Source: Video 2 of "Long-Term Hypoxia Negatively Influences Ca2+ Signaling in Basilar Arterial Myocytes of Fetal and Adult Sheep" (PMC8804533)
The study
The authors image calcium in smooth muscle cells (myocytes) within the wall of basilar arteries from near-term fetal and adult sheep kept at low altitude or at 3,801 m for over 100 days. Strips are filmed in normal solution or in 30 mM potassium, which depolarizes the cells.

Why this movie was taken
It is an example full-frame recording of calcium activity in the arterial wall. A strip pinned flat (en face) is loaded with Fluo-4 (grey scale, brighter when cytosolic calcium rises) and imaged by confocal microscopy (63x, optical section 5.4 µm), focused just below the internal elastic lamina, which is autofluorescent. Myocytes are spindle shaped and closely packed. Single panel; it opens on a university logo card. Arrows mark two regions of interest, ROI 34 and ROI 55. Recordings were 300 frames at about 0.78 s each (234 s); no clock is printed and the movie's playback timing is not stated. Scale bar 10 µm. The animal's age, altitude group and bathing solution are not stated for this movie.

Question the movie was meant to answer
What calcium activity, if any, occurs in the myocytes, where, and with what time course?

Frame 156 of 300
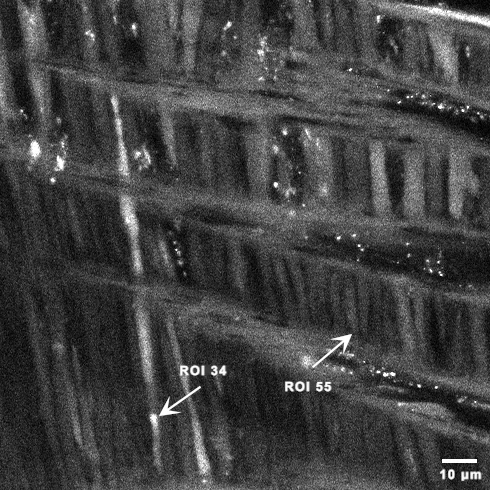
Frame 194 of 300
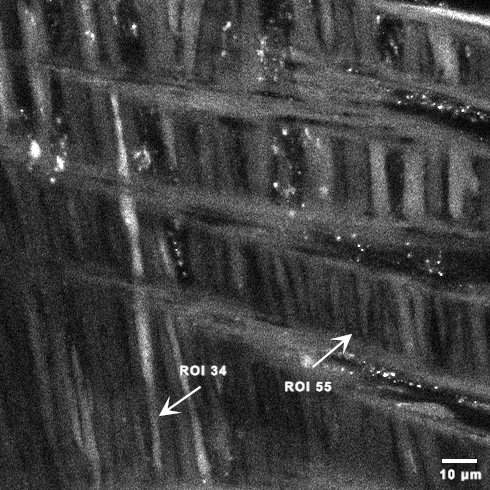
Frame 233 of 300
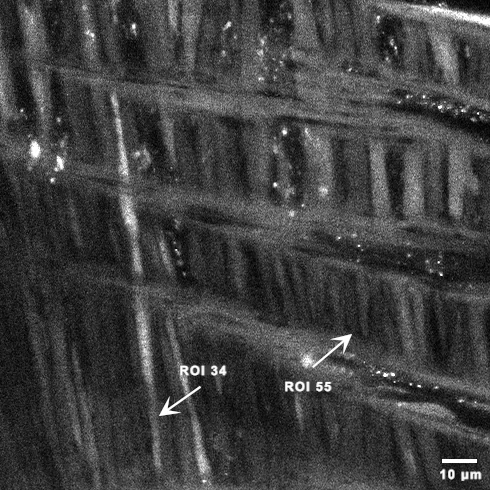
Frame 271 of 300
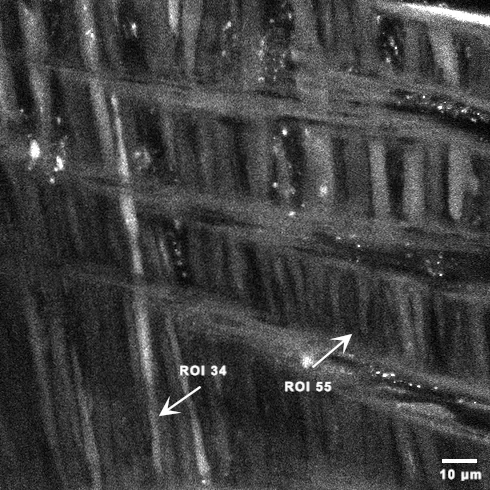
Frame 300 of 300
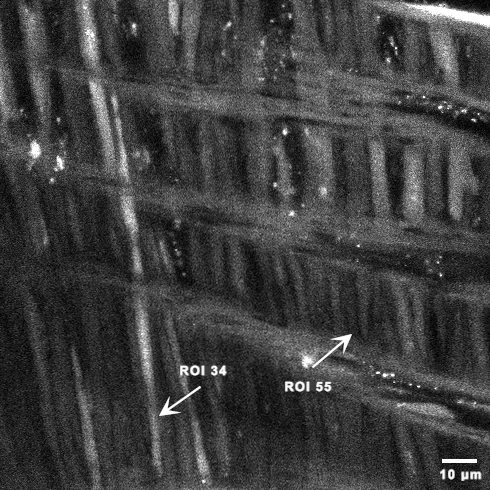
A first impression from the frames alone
One unstimulated myocyte switches to a sustained, near-uniform high-calcium state while its neighbours do not. Seen: this cell is unremarkable until about frame 257-265. It then brightens over at least 40 µm on both sides of a lamina fold, more than doubles below the fold by about 280, and is still bright at 300. No front is seen, the adjoining bright cell stays steady, and no shortening is evident. Everything else here lasts one image to a few seconds, so this is a different kind of response. Inference: prolonged calcium entry, failed extrusion, early injury, or a spontaneous change of state without coupling to neighbours. It also raises the possibility that the persistently bright cell next to it entered the same state before recording began. Caveat: slow movement of the cell into focus could contribute.

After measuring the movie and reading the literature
A cell's late calcium rise, cut off mid-event
One unstimulated artery muscle cell really does double its calcium signal near the end of the clip, but the clip stops about 16 s into the event, halfway through the recording, and what is visible fits the slow calcium oscillations the paper already measures.

The decisive test cannot be run: the clip stops before the event ends, so nobody can tell from it whether this cell recovered.

What is seen is real, in one cell of one movie. Late in the clip a spindle-shaped myocyte in an unstimulated adult strip brightens along at least 45 µm, on both sides of a lamina fold, while adjacent cells do not. The lower part rises 2.16-fold and the upper 1.48-fold, with the same midpoint (106.4 and 106.2 s) and no front that 0.78 s sampling can resolve. Focus explains it poorly: drift is at most 0.05 pixel, the cell's edges stay put, and the bright neighbour and folds do not brighten. There is no second dye to close this fully.

The claim of a switch to a sustained, different state fails on three points. First, the clip holds 157 distinct images, about 122 s of a 234 s recording; ROI 34 spark times matching the published trace confirm the clock. The event is above half-maximum for only 16.4 s before the cut. Second, the cell was not quiet before: four brief transients precede the rise. Third, other cells here also have slow events: 8 rise and recover over 5-24 s, 2 of them lasting at least 12 s.

Some results favour the first reader. This is the largest slow event in the movie: none of the recovered ones reaches 2-fold. It shows no significant decline by the last frame, and the upper part is still creeping up. Events of this size that recover were counted only in depolarized strips (7 in Video 1, 1 in Video 3).

The paper covers this class. Medium oscillations last 4-40 s and spread relatively uniformly through a myocyte; rarer long ones plateau beyond 40 s. Both are counted in unstimulated adult normoxic strips, with ranges that include this event (Figs 4, 5), and about 70% of such cells oscillate (Fig. 3). Fig. 6B plots one closely similar unstimulated adult event, with small earlier transients and recovery after about 20-30 s. The text notes that neighbours need not be correlated. This cell itself lies outside the Fig. 2Aa crop.

I conclude, at about 85%, that this is the start of a spontaneous whole-cell oscillation, truncated by the clip. Its recovery, calcium source and mechanism are untested; injury or failed extrusion is not excluded. Whether the parts above and below the fold are one cell is unproven (earlier fluctuations correlate 0.31 across it, 0.60-0.67 within each part). Nothing ties the steady bright neighbour to the same state. The check is simple: view the remaining 112 s of the original recording.

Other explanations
1. Lasting high-calcium state (injury, phototoxicity, failed extrusion, prolonged entry), about 10%. For: largest event in this movie, no decline yet. Against: only about 16 s seen, size and rise are within published ranges, transients preceded it. No viability dye or blocker; not excluded.
2. Movement into focus, about 3%. Against: drift at most 0.05 px (in a registered movie), adjoining bright cell, folds and neighbours unchanged, cell edges in the same place, synchronous gain on both sides of a fold.
3. The persistently bright neighbour entered the same state earlier. It is flat apart from slow dimming (148 to 141); heavier loading or position in focus explains it equally. Cannot tell.
4. Fast wave entering from outside the frame: a possible mechanism within the best reading, not resolvable at 0.78 s per image.
5. Display scaling or editing, under 1%: the rest of the field does not change.

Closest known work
Nearest: PMC8804533 (source, opened): same artery, dye, bath and event class, with amplitude, rise and duration plotted. Left as new: only that this one cell is not traced, and its end is unknown.
PMC11573761 (passages opened): fetal sheep middle cerebral artery, whole-cell oscillations of 6-40 s spreading uniformly, counted in control and 30K; other artery and age.
PMC10253939 (passages opened): same group, sorts vascular myocyte events into <4, 4-40 and >40 s.
PMC2638024 (passages opened): rat retinal arterioles; spontaneous sparks sum into prolonged oscillations of several seconds; shorter, at 37 °C.
Shen et al. 2018 (pulmonary arteries, cited as origin of the classes): not found in the search, not opened.

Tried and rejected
Focus or drift (registration, cross-profiles, fold and neighbour controls): rejected. Propagating front: none resolvable. First event detector: text overlays gave false hits of about 30 s, so it was replaced by one with overlays masked and an elongation filter. That one still merges or splits some events and picks up slow baseline ramps in Video 2 at the 1.3 threshold, so its counts are approximate. One hand-placed box, Video 3 (61,381), showed nothing (peak 1.14), and Video 2 (175,140) is a ragged slow decline rather than a clean event; neither is used as evidence. Fig. 6B as this same cell (similar onset near 103 s): rejected on field geometry. One cell or two across the fold: not settled.

